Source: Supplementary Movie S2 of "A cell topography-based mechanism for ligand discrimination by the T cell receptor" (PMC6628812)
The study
The authors combine a mathematical model with imaging of T cells settling on artificial surfaces, to ask how contact size and the behaviour of surface proteins in the contact affect receptor triggering.

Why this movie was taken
It is a control for the model's assumptions about CD45, a large surface phosphatase. Jurkat T cells (human T cell line) expressing the adhesion protein CD48 are placed on a supported lipid bilayer carrying the extracellular domains of rat CD2 (the small binding partner of CD48) and CD45RABC (Halo-tagged), at a CD2:CD45RABC ratio of 4:1. Both fluorescent proteins are on the bilayer; no cell label is mentioned. Two channels of the same field, acquired simultaneously: by the printed labels, left (green) is CD45RABC and right (red) is CD2. The written caption gives the opposite (CD2, Alexa Fluor 488, green, left; CD45RABC, TMR), so the channel identity is not certain. The printed clock runs from 00:00 to 07:58 min, about 2 s per frame. A scale bar is drawn; its length is not known here.

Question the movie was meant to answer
How are the two bilayer proteins distributed over time where T cells touch the bilayer?

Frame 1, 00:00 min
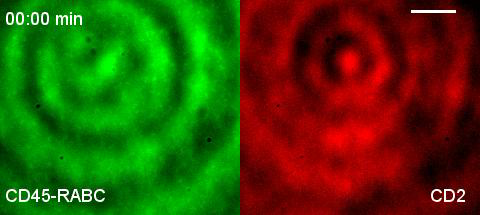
The system is a two-part imitation of a T cell contact. A fluid lipid bilayer carries the small adhesion protein CD2 and the tall phosphatase ectodomain CD45RABC, and Jurkat cells bring CD48, the ligand for CD2. CD2-CD48 binding should hold the two membranes roughly 14 nm apart, as known from structural work. The RABC form of CD45, the longest isoform, stands well above that, so fitting it into the gap would mean bending the membrane or tilting or compressing the protein. On a T cell, CD45 removes phosphates from the receptor's signalling tails, and in the kinetic-segregation model its exclusion from close contacts lets those phosphates persist. Here CD45 sits on the bilayer, so the experiment tests whether size and adhesion alone can sort the two proteins, with no link to the cell's cytoskeleton.

At 00:00 no contact is recognisable. Both proteins appear spread across the bilayer, with no patch where one is enriched and the other depleted. The broad rings are probably uneven illumination, since they differ between channels, and the tiny dark specks lack both signals, unlike an adhesive contact. I follow the printed labels, but the caption reverses them; a contact should identify CD2 as the protein that accumulates.

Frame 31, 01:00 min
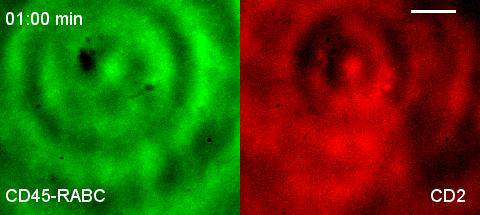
The Jurkat cells have begun to make close contacts, and CD45RABC is being squeezed out of them. A small CD45RABC-poor gap opens from about 00:24, is nearly empty by about 00:34, and then widens steadily to 01:00. A second, weaker gap appears at about the same time and by about 00:48 trails a thin streak, perhaps a narrow cell protrusion or membrane ridge touching down. Without a cell label, I cannot say whether one cell made both.

At the second site CD2 gathers into a small bright spot by about 00:50, as expected if freely diffusing CD2 is trapped by CD48. This supports the printed labels over the caption. At the larger gap CD2 shows only faint specks, from about 00:36, beside a region already dim at the start, so a bilayer defect is not yet ruled out there.

Probably, CD2-CD48 bonds zip the membranes together at the contact edge, and mobile CD45RABC diffuses away. The first spot empties in about ten seconds, so the slower widening that follows would reflect how fast adhesion spreads.

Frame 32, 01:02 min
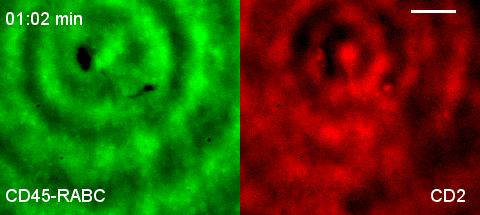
CD45RABC remains excluded from both contacts, and the exclusion now looks cleaner. The larger gap has become a compact, smooth-edged oval, without the small satellite gaps of two seconds ago. The second is darker, with its streak sharply drawn. However, the background pattern changed across the whole field in both channels within this one step, which suggests refocusing, so I would not read the sharper edges as a sudden burst of segregation. The broad CD2 changes away from the contacts likewise need not mean protein movement.

The pairing at the second contact is now clearer: a distinct CD2 spot sits where CD45RABC is lowest, as expected if CD48 binding holds CD2 in a gap too narrow for the phosphatase. At the larger gap a small CD2 spot lies near one edge, but the neighbouring dimness still obscures how much CD2 has accumulated. The streak shows no clear CD2 enrichment, so CD45RABC loss there may reflect closely pressed membrane with few bonds, though this is a guess.

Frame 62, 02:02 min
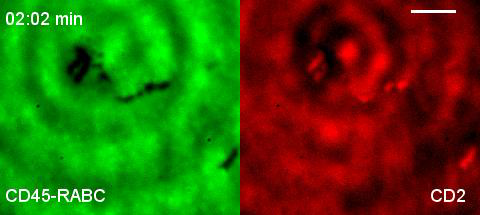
The Jurkat contacts are now spreading as irregular, branching patches, and CD2 is collecting where CD45RABC is lost. From about 01:10 the large contact turns from a compact oval into a lobed patch, while small satellite gaps widen beside it. CD2 gathers there from about 01:38, and by 01:52 to 02:02 it forms short bars that match two CD45RABC-poor lobes, with CD45RABC remaining in the notch between them. This is therefore adhesion; my earlier bilayer-defect alternative now looks unlikely.

The streak's contact extends outward from about 01:38 and gains a second CD2 spot. CD2 also brightens at the streak's opposite end, so at least parts of it carry bonds. A third contact is faint by 01:52 and by 02:02 is an elongated CD45RABC gap filled with CD2, showing sorting within roughly ten seconds, though a focus change may sharpen the last steps.

Probably, ridges or protrusions of the cell surface touch down first, and CD2-CD48 binding then extends adhesion along them. CD2 becoming obvious after the large gap opened could reflect gradual trapping, or weak early signal.

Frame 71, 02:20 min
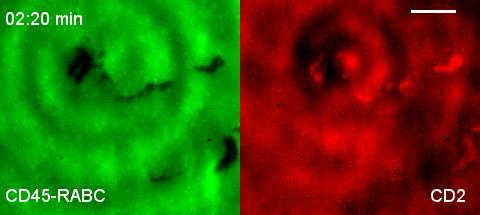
The Jurkat cells are now making new contacts and quickly extending the recent ones, while the oldest barely grow. In the best example, beyond the outer end of the streak, a faint CD45RABC gap and a thin CD2 line are both visible by 02:04. They extend and strengthen together, by 02:18 they send a narrow tail back toward the streak, and by 02:20 they match closely in shape. Here trapping and exclusion are coupled within a few seconds, so the apparent CD2 delay at the large contact was probably weak early signal.

The contact near the field's edge broadens, and another small CD2-bearing gap appears beside it from 02:16. Its CD2, however, becomes dimmer and more uneven, perhaps because bonds are spread over more membrane, though uneven illumination could contribute. A further contact opens from about 02:06 and darkens in CD45RABC without clear CD2 enrichment, so close apposition may exclude CD45RABC with few bonds.

The large contact and streak barely expand. In the large contact the tips of the two lobes meet between about 02:04 and 02:10 and close around a small pocket that still holds CD45RABC, while CD2 shifts from bars toward a curved strip. Probably adhesion spread around this pocket without binding the membrane over it.

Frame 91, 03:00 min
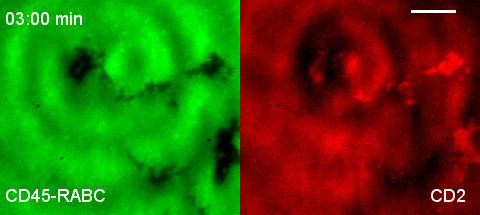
The Jurkat contacts are now enlarging and joining as well as starting anew. The edge contact lengthens and widens, merging with its small neighbour by about 02:24, and CD45RABC stays almost absent from it. CD2 there becomes brighter by 03:00, so the earlier dimming was not lasting dilution of bonds; diffusion from the surrounding bilayer probably keeps supplying CD2.

The contact beyond the streak lengthens its narrow tail until about 02:34, then broadens and gains satellite gaps, with CD2 matching the main patch and tail. Below the streak's outer end, a faint CD45RABC gap appears by 02:54, and a CD2 spot is clear at 03:00, again sorting within seconds.

The lower contact branches: a thin curved arm emerges around 02:40 and lengthens. Only faint CD2 specks appear nearby, so bonds may be sparse, or hidden by dim illumination.

The large contact and streak hardly spread, suggesting that local membrane shape, rather than CD2 supply, limits them. Their CD45RABC gaps also become slightly shallower and do not fully recover when focus improves at 02:46, so a little CD45RABC may be coming back where the membrane is held less tightly.

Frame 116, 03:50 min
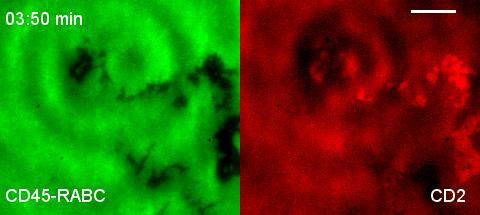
The Jurkat contacts keep growing, mostly by adding small adhesive patches next to existing ones. The contact beyond the streak is the clearest case: satellite gaps along its flank, more numerous by 03:16 to 03:24, join into a ragged arm reaching toward the edge contact, with CD2 filling it. Its tail breaks up and leaves a discrete CD2-bearing patch. Probably, once one membrane fold is bound, neighbouring folds come within reach of CD2. The edge contact, by contrast, stops growing at about 03:30.

The small contact below the streak enlarges, and its CD2, faint until about 03:24, becomes a bright, compact spot by 03:42.

The lower contact forks, and new gaps open below it, yet CD2 is not enriched there. Around 03:20 to 03:32 CD2 is even about 20% lower in the gap than beside it, so both proteins are reduced. Close membrane with few bonds, a local change in the bilayer, or dim illumination remain possible.

In the large contact, CD2 lies around the paler pocket of CD45RABC that its lobes enclosed. This pocket never cleared, so unbound membrane over it is a simpler reading than CD45RABC re-entering it.

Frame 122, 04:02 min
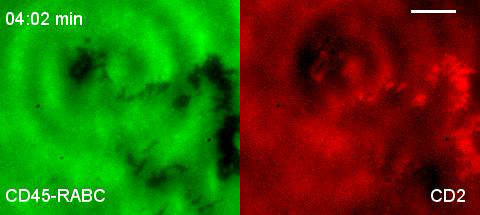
The Jurkat contacts are mostly holding their shape, with CD45RABC still excluded and CD2 still retained after bond formation has slowed. Individual CD2-CD48 bonds are known to be short-lived, so the stable patches probably reflect constant exchange of CD2 within a gap that stays narrow.

Local rearrangement continues. At the outer end of the streak, a second CD2 spot strengthens beside the first by 04:00 to 04:02, while CD2 at its inner end dims, perhaps because bonds there are being lost. CD45RABC, however, shows no clear return at that end, and a slight loss of focus in the last frame could contribute.

In the large contact, CD2 forms a thin loop around the paler CD45RABC pocket, which is indistinct at 04:02 as detail softens. The lower contact still lacks clear CD2 enrichment beyond faint streaks.

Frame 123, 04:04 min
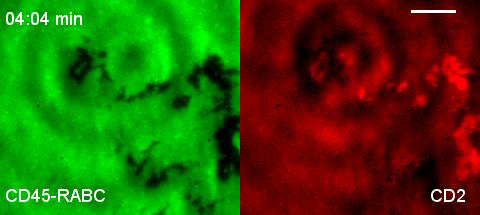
The Jurkat contacts probably did not change their adhesion much in these two seconds. CD45RABC gaps sharpen across the whole field and the background pattern shifts in both channels, so this is a return to focus rather than a burst of exclusion.

The sharper view does show how finely the proteins are sorted. In the large contact, CD45RABC is missing from a narrow ring around a paler centre, and CD2 lies in a matching loop. This fits a pocket that adhesion grew around, where the membrane probably never came close, better than membrane lifting after binding. The edge contact similarly has CD2 curving around a pocket that keeps CD45RABC.

CD2 is again a bright spot at the streak's inner end, so its dimming in my last note was probably defocus, not bond loss. The lower contact still lacks clear CD2 enrichment despite its crisp CD45RABC gaps, so blur alone does not explain this; sparse bonding or dim illumination remains possible.

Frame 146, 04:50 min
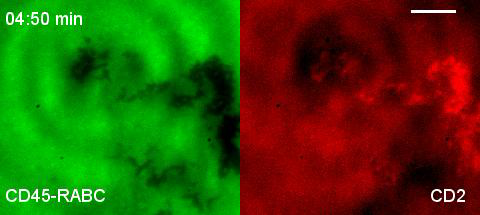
The Jurkat cell surface is still extending adhesion, chiefly where contacts lie close together. The contact beyond the streak pushes its lower end toward the edge contact: CD45RABC clears from this arm while CD2, still weak there at 04:12, fills it by about 04:28 and then strengthens and broadens through 04:50. The small contact below the streak also stretches sideways, its compact CD2 spot becoming a bar by 04:28. By 04:34 its CD45RABC gap reaches toward the larger contact, with patchier CD2 between them. Probably, bonds at the existing margins hold adjacent membrane close enough for more CD2-CD48 binding.

The edge contact is doing the opposite: its lower end recedes as CD45RABC returns, and its area falls by roughly 15%.

The lower contact now shows some bonding. From about 04:15 a small CD2 spot forms where CD45RABC is lowest and is distinct at 04:36, while the thin arms stay CD2-poor.

The large contact and streak largely keep their shapes. Their paler CD45RABC gaps and dimmer CD2 at 04:50 follow a loss of sharp detail across the field from about 04:38, so defocus is likelier than detachment.

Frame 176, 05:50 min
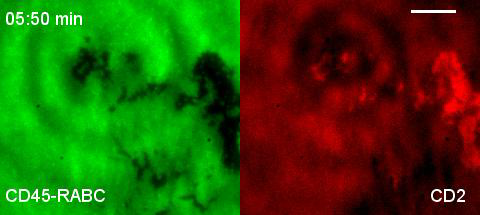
The Jurkat contacts are now both fusing and pulling back. The contact beyond the streak grows toward the edge contact: the CD45RABC bridge between them narrows and is nearly gone by about 05:30, while CD2 strengthens at the junction and the two CD2 patches nearly join by 05:40. Probably, bonds on both sides hold the intervening membrane close enough for binding. The edge contact's far end keeps receding meanwhile.

On the flank facing the streak, sorting reverses. By about 05:20 to 05:28 CD45RABC refills the shoulder of this contact as CD2 fades from it. So exclusion is reversible and seems to last only while the membrane is held close. Perhaps ruffling or contraction peels it away, but without a cell label I cannot tell. The small contact below the streak mainly changes shape: its CD2 bar breaks up, then gathers into a compact spot by about 05:46.

The lower contact gains thin branches and keeps a CD2 spot at its darkest CD45RABC gap, evidence of bonds at its centre. The streak's inner end sprouts a short CD45RABC-poor spur from about 05:30. The large contact changes little beyond focus.

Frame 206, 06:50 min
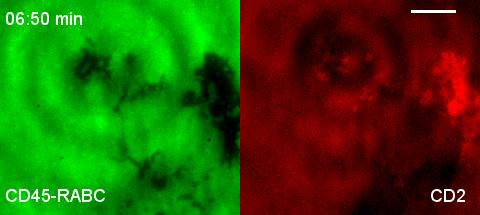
The Jurkat contacts are mostly holding, with CD45RABC still kept out of the large and fused contacts, but some smaller adhesions are probably losing CD2-CD48 bonds. The CD2 spot at the streak's outer end fades by about 06:10, while fine detail elsewhere is still sharp, and does not return at 06:50, so bond loss is likelier there than blur. CD45RABC shows little refilling at that end, perhaps because the membrane stays close briefly after most bonds go. The opposite end gains adhesion: its new spur carries a compact CD2 spot by about 06:30.

From 06:20 to 06:40 both channels soften across the field, so the paler streak and dimmer CD2 in the large contact cannot be read as detachment. CD2 at 06:50 is concentrated in the upper part of the fused contact and weaker in the edge part, whose lower end continues to recede as CD45RABC returns.

A thin CD45RABC-poor line now joins the streak's inner end to the lower contact's arm, possibly a membrane ridge of one cell. It carries no clear CD2. The lower contact keeps a faint CD2 spot at its centre, but its arms lack clear enrichment.

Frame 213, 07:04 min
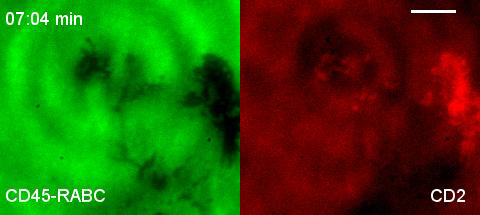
The Jurkat contacts are mostly in a steady state: CD45RABC stays out of the large and fused contacts, and CD2 remains concentrated in the fused one. The clearest trend is in the streak, where the CD45RABC gap becomes paler and less sharply defined over these 14 seconds. The CD2 spots at its inner end persist, however, and the lower contact's fine branches blur at the same time, so gradual defocus explains this better than detachment, though slight lifting of a thin membrane ridge is possible.

CD2 in the fused contact looks more continuous into the edge part than at 06:50. Softer focus also smears bright signal into neighbouring membrane, so I would not read this as CD2 redistributing.

A faint CD2 arc is visible near the streak's outer end at 07:04, but CD2 within that gap is still no higher than beside it, so bonds there remain few. The lower contact keeps a faint CD2 spot at its centre, without clear enrichment along its arms.

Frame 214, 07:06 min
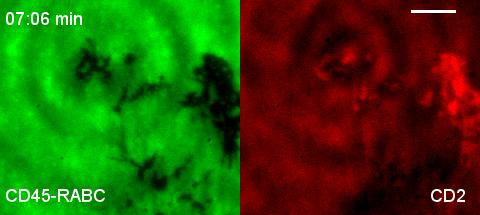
The Jurkat contacts probably did not change their adhesion in these two seconds. Detail sharpens in both channels together, so this is a return to focus, and it confirms that CD45RABC was still excluded along the streak while it looked pale. The streak is again narrow and low in CD45RABC, and CD2 still marks its inner end.

The sharper view shows that exclusion and CD2 enrichment do not always coincide. At the streak's outer end CD45RABC is clearly missing, yet CD2 is mostly dim apart from a faint arc. In the lower contact only the centre has a CD2 spot; along the arms CD2 even looks reduced where CD45RABC gaps are crisp. Close membrane with few bonds remains possible, but local bilayer loss would lower both proteins, and uneven illumination could also contribute.

The thin line between the streak and the lower contact persists in focus, still without CD2 enrichment, so a closely pressed ridge with few bonds is possible. In the fused contact CD2 in the edge part is again patchy, so its fuller look at 07:04 was blur. That part now ends in two thin CD45RABC-poor prongs, perhaps retraction fibres left as the cell margin withdraws.

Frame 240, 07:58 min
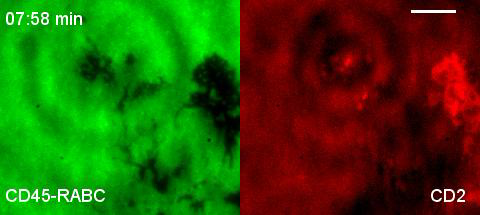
The Jurkat contacts are still remodelling at the end, moving adhesion from some margins to others. The small contact below the streak loses its compact CD2 spot by about 07:24 and is drawn toward the fused contact, leaving a thin CD45RABC-poor line. The fused contact also broadens toward the streak, with CD2 filling the new lobe in a looped pattern. Its edge part keeps receding, to about 40% of its area near 03:30, as CD45RABC returns. Below it, a new contact enters at the field's edge from about 07:26 and grows, CD2 bright where CD45RABC is lost. Probably, the cell surface is peeling or contracting in places while new bonds form elsewhere.

The large contact shrinks into a rosette. Its outer CD2 spot is intermittent and last visible at about 07:48; at 07:58, when detail is sharper, CD2 averaged over this gap is no higher than around it, so bond loss is likelier than blur. The streak keeps two CD2 spots at its inner end.

Overall, CD2 gathers where CD45RABC is lost in most contacts, and both changes can reverse, so bilayer proteins can sort without cytoskeletal anchorage of their own. The lower contact keeps CD2 at its centre; its CD2-poor arms and the streak's outer end remain unexplained.

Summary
Jurkat CD48 binds mobile CD2 on the bilayer, which probably holds the membranes too close for CD45RABC: the CD2-ligand complex spans about 15 nm (PMC11969063), while bilayer-anchored CD45RABC averages about 25 nm in height (PMC6170634). Bound CD2 accumulates while CD45RABC diffuses out. No contact is recognisable at 00:00. The first CD45RABC-poor gap opens from about 00:24, and a second gains a CD2 spot by about 00:50. From 02:04 to 02:20 a new contact gains CD2 and loses CD45RABC together, in nearly the same shape, so sorting takes seconds. By 04:02 this contact has broadened through ragged arms and satellite patches; around 05:30 to 05:40 it nearly fuses with the contact near the field's edge. Sorting is reversible: the edge contact recedes from about 03:40, CD45RABC refills another margin by about 05:28 as CD2 fades, and the large contact shrinks and loses its CD2 excess by 07:58. The fused contact then remains CD2-rich and CD45RABC-poor. Neither bilayer protein has its own cytoskeletal anchor, although cell movement may still shape the gaps. Changing focus and uneven illumination limit intensity comparisons.

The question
The movie answers this partly: both proteins start spread across the bilayer, then CD45RABC is depleted at contacts and CD2 is enriched in most of them. The clearest evidence is the contact beyond the streak at 02:20 and the fused contact at 04:02, 06:50 and 07:58. CD45RABC stays low there for minutes, apart from retreating margins and small pockets. The inverse pattern is not universal: the lower contact's arms, and late in the movie the streak's outer end, show CD45RABC loss with little CD2. The enriched protein's behaviour fits the printed labels, but this inference assumes CD2 is the one trapped. The movie cannot give gap width, absolute protein densities or effects on receptor triggering.

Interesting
1. CD45RABC loss and CD2 gain can be uncoupled. The lower contact has little CD2 until about 04:15, then a CD2 spot at its centre that lasts to the end, while its arms stay CD2-poor; the streak's outer end loses its CD2 spot by about 06:10 but keeps its gap. Close membrane with few bonds is possible, but so are local bilayer damage and dim illumination. I am confident of the mismatch, not of its cause. A lipid dye, a small inert bilayer protein and a membrane-height measurement would separate these.

2. Adhesion spreads through branches and satellite patches that merge, rather than as a smooth disc (02:20 to 04:02), and it can enclose pockets that keep CD45RABC, as when two lobes of the large contact close between 02:04 and 02:10. The pattern is clear; membrane folds or microvilli as its template are a guess. Imaging a cell-membrane label alongside CD2, with and without actin inhibitors, would test this.

3. Neighbouring margins gain and lose adhesion at once: the edge contact falls to about 40% of its peak area, ending in thin prongs, while the contact joined to it broadens and a new one forms below. I am fairly confident of this remodelling, but contraction or peeling as the cause is speculative. Actin or myosin inhibition with single-molecule CD2 tracking could distinguish cell forces from bond turnover.

